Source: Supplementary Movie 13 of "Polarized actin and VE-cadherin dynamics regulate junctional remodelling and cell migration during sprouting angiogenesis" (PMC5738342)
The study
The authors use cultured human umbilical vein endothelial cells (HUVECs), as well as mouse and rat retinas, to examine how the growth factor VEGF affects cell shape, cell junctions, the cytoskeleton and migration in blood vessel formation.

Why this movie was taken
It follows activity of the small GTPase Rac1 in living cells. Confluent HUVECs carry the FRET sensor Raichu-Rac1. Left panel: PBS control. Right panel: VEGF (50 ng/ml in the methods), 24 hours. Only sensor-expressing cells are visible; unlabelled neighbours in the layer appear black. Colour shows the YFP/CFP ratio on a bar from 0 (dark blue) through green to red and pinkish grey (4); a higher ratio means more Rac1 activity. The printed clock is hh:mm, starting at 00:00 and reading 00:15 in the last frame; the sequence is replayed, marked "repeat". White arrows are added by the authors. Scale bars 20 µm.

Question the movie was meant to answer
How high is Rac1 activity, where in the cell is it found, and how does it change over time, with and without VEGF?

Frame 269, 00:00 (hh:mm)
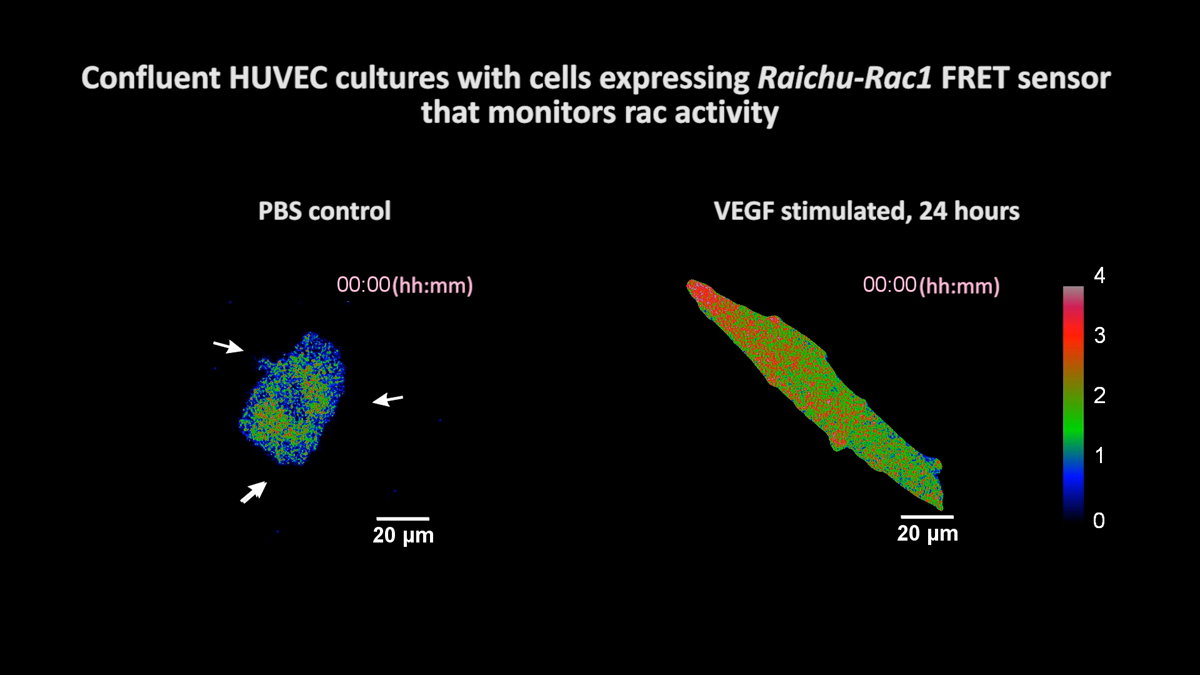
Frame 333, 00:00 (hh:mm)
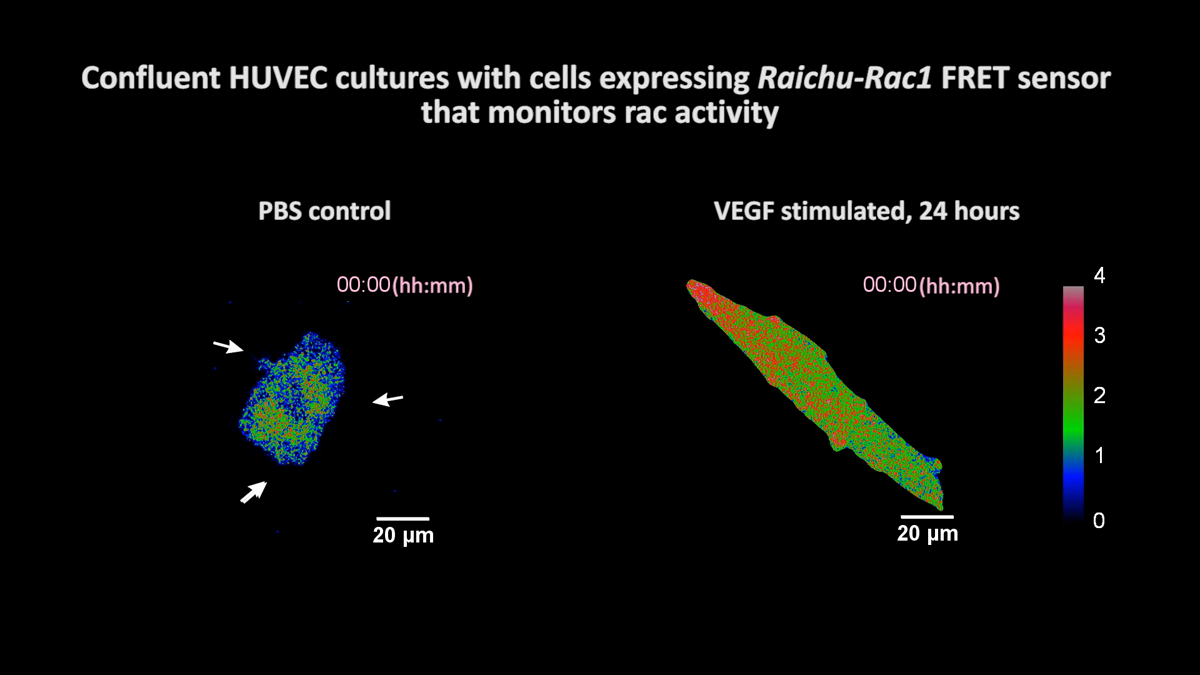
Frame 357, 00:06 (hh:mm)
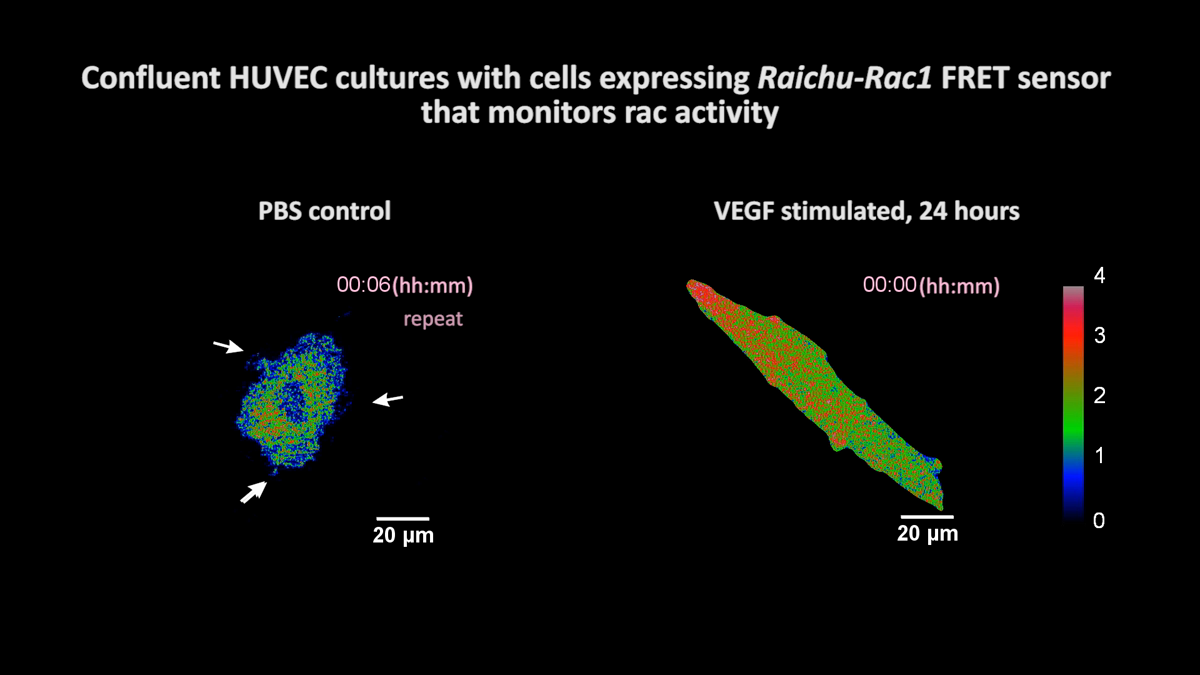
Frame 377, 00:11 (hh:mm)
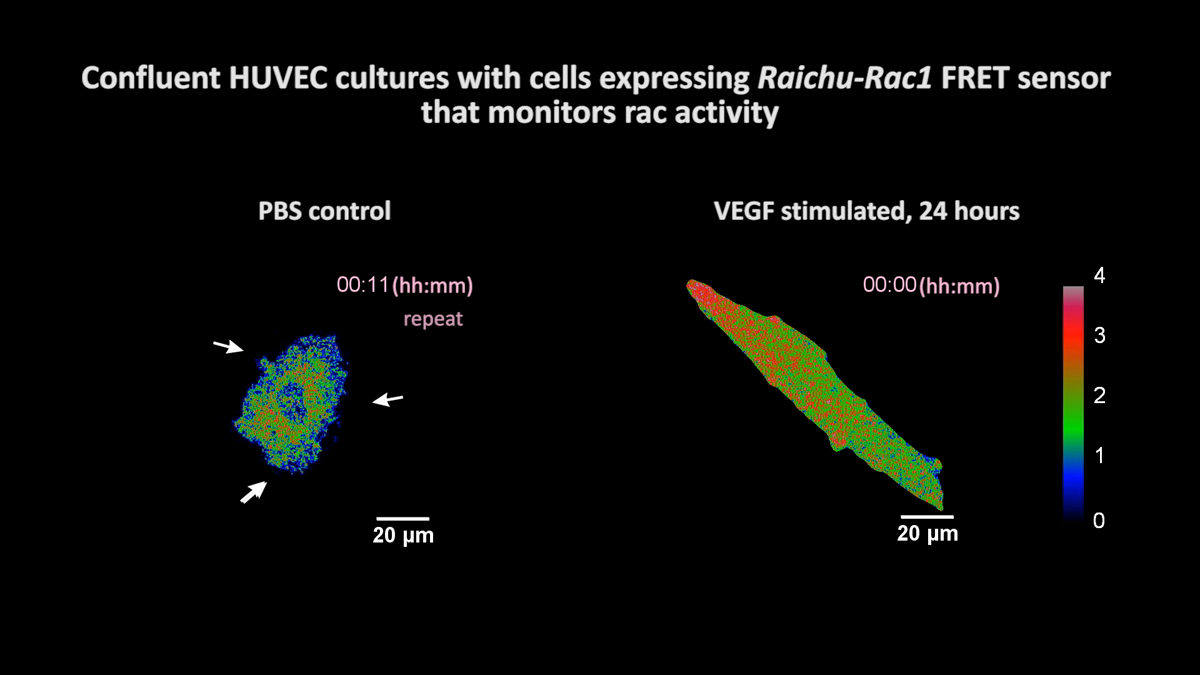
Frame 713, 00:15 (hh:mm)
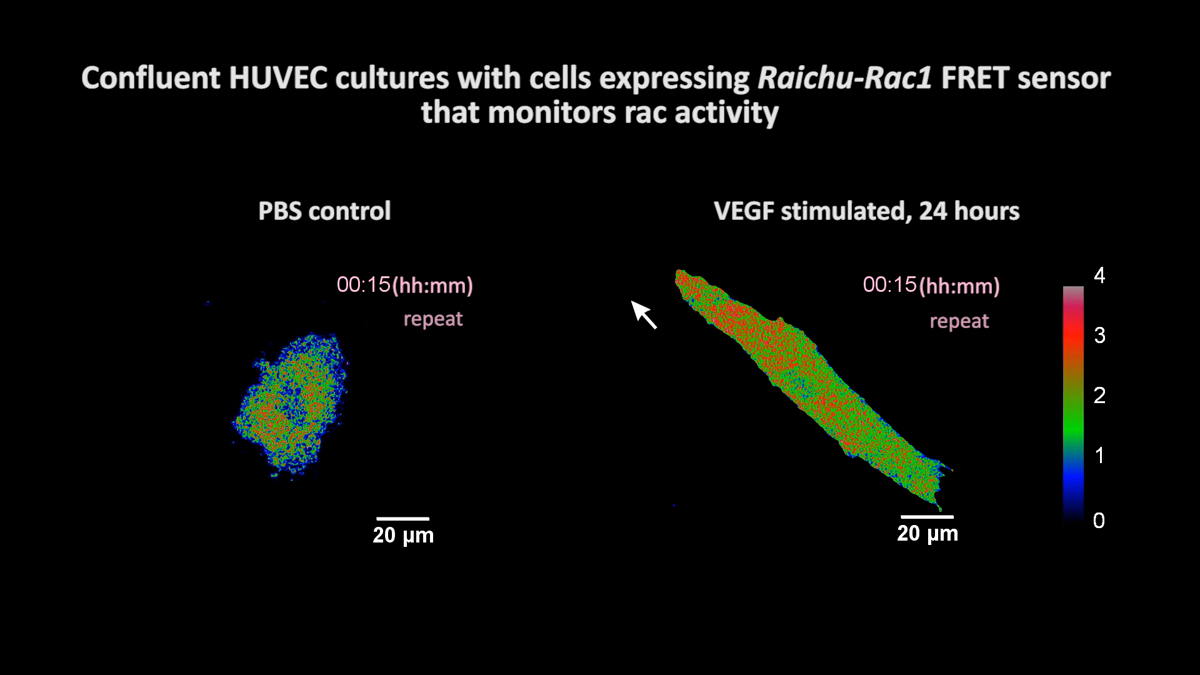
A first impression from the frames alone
The front loses its Rac1 peak while it is extending. Seen: the tip reads about 3 at 00:00 and about 2.2 by 00:12, with an early drop to about 2.7 by 00:04. Over the same period it broadens and moves out about 6 µm, mostly between 00:05 and 00:11. The whole cell's ratio falls only about 5%, so uniform bleaching does not account for it. The simple expectation is that the most Rac1-active site protrudes and stays most active. Known elsewhere: Rac1-GTP can lead protrusion and be low at maximal edge speed. Inference: the high starting peak may be a primed state that is spent, or switched off by local GAP activity, as the edge advances. This would mean the VEGF polarity state is cyclic rather than fixed. Thinning or widening of the tip could also lower the measured ratio. Only one cell and one extension are shown.

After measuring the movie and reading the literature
Rac1-hot zone shrinks as one cell lengthens
In the single VEGF-treated vessel-lining cell filmed, the Rac1-active zone at the front shrinks towards the very tip as the cell lengthens; the outermost few micrometres stay bright through most of the push and read lower only at the end, when an imaging change may contribute.

The first reader proposed that the front of a VEGF-elongated endothelial cell loses its Rac1 peak while extending. This rests on one cell and one 15-minute recording replayed five times. The tests that would settle it, raw CFP and YFP images, an inactive sensor, a thickness marker and more cells, cannot be run here.

Following the tip, it hardly moves for five minutes, advances about 5 µm between 5 and 11 minutes, then nearly stops, while the rear stays put. The fading is real for part of the front. The zone 6-10 µm behind the tip falls from 3.26 to 2.57 by 11 minutes and 2.39 at the end; none of 800 size-matched discs elsewhere in the cell falls as much. The cell centre is flat, so uniform bleaching fails, and outline width does not explain it.

The outermost 5 µm behaves differently. It reads 3.20 at first, 3.37 during fast extension, 3.10 at 9-11 minutes and 2.77 at the end; only the last value is clearly lower than the extension value. So the very tip is not seen to lose its signal through most of the push. The active zone shrinks towards the tip.

Whether the tip then switches off is uncertain. Its late loss from the starting value is unremarkable (6% of discs match it), and the thin rear end falls at least as much at the same time. A focus or background change at 11-12 minutes could explain that part (about 40%). The distal band is also small and partly clipped at the top of the colour scale, so a change there could be hidden. The correlation with tip speed is not secure: 1 of 15 time shifts does as well.

The paper shows polarised Rac1 as a still, a line profile and cell averages, and describes transient lamellipodia at cell poles. I found no time course of the tip ratio in Figs 7, 8 and 10, Supplementary Fig. 7 or the text passages read. Closest in print, fibroblast Rac1 concentrates near the edge during protrusion (PMC4766498), and Rac1 can decline after protrusion onset (PMC8942371); front oscillations are also described (PMC7380942).

Seen: a shrinking hot zone in 1 of 1 cell. Untested: that it is Rac1-GTP rather than optics, any cause, a spent primed state, or a cycle. It is best treated as an ordinary, modest example of known edge behaviour (about 50%).

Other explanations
1. Focus, background or thickness change at about 11-12 min. As the main cause of the late outermost fall: about 40%. For: rear 0-8 µm steps down to 0.778 at 11-12 min, tip 0-5 µm to 0.883, whole cell to 0.976; lateral rim falls 1.65 to 1.37. Against: the 20-60 µm region is unchanged. As the cause of the 6-10 µm fade: about 15%, since that band is already down to 2.57 at 11 min. A slow local change in tip height or neighbour overlap is not excluded.

2. The reader's primed peak spent or switched off as the edge advances, about 15%. For: the 6-10 µm zone falls before fast advance begins and keeps falling during it. Against: the outermost band does not fall until late. GAP activity and cycling are untested.

3. Passive redistribution of hot cytoplasm, about 10%. For: the highest 2 µm bin moves from 6-8 µm behind the tip at 0 min to 0-4 µm at 5-8 min. Against: the 6-10 µm band falls by 3 min, when the tip has barely moved.

4. Uniform bleaching, under 5%: 20-60 µm is flat; the control cell's ratio rises 1.24 to 1.51, which shows that ratios drift in this setup.

5. Outline width, under 5%: the loss remains at matched distance from the edge (3.19, 3.19, 2.69 at 1.4-2.1 µm in). Vertical thickness is not measurable.

6. Compression or colour decoding, under 5%: chroma-only, smoothed and red-fraction measures agree.

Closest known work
Nearest, PMC4766498 (opened at relevant passages): in PDGF-pulsed fibroblasts edge Rac1 rises and concentrates in a focused edge-proximal zone during protrusion, stays on during stalling, goes off on retraction. Same: focusing at the advancing edge. Differs: endothelial cell, 24 h VEGF, confluent layer; here any loss comes at stalling and is not separable from an optical step.

PMC8942371 (opened at relevant passages): Rac1-GTP peaks 20-30 s before protrusion and declines to a nadir at maximal edge speed. Same: Rac1 falling while an edge advances is known. Differs: 1-2 µm band, seconds; 1 min sampling cannot test it.

PMC7380942 (opened at relevant passages): model, RhoA FRET and fixed-cell Rac1 images supporting Rac1/Rho oscillation at the front. Same: episodic front Rac1 is expected. Differs: no VEGF endothelial time course seen there.

PMC6119192 (abstract only): oscillating endothelial junction lamellipodia; Rac1 not mentioned.

Left as new: only this single-cell time course after VEGF.

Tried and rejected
Narrowed after checking: my first reading that the tip collapses because the advance ends. In a size-matched test the 0-5 µm late/early loss (0.862) is only at the 5th percentile of 1500 discs, and the thin rear end drops as much (0.841). A wider rear band (0-12 µm) gives 0.955, so the rear comparison depends on band size.

Rejected: replays as repeats; fixed-region effect; uniform bleaching and outline width. Not used: lagged correlations, dominated by trends. Inconclusive: misregistration from opposing rims. Movie 12 ARP2/3 changes not counted as a repeat.

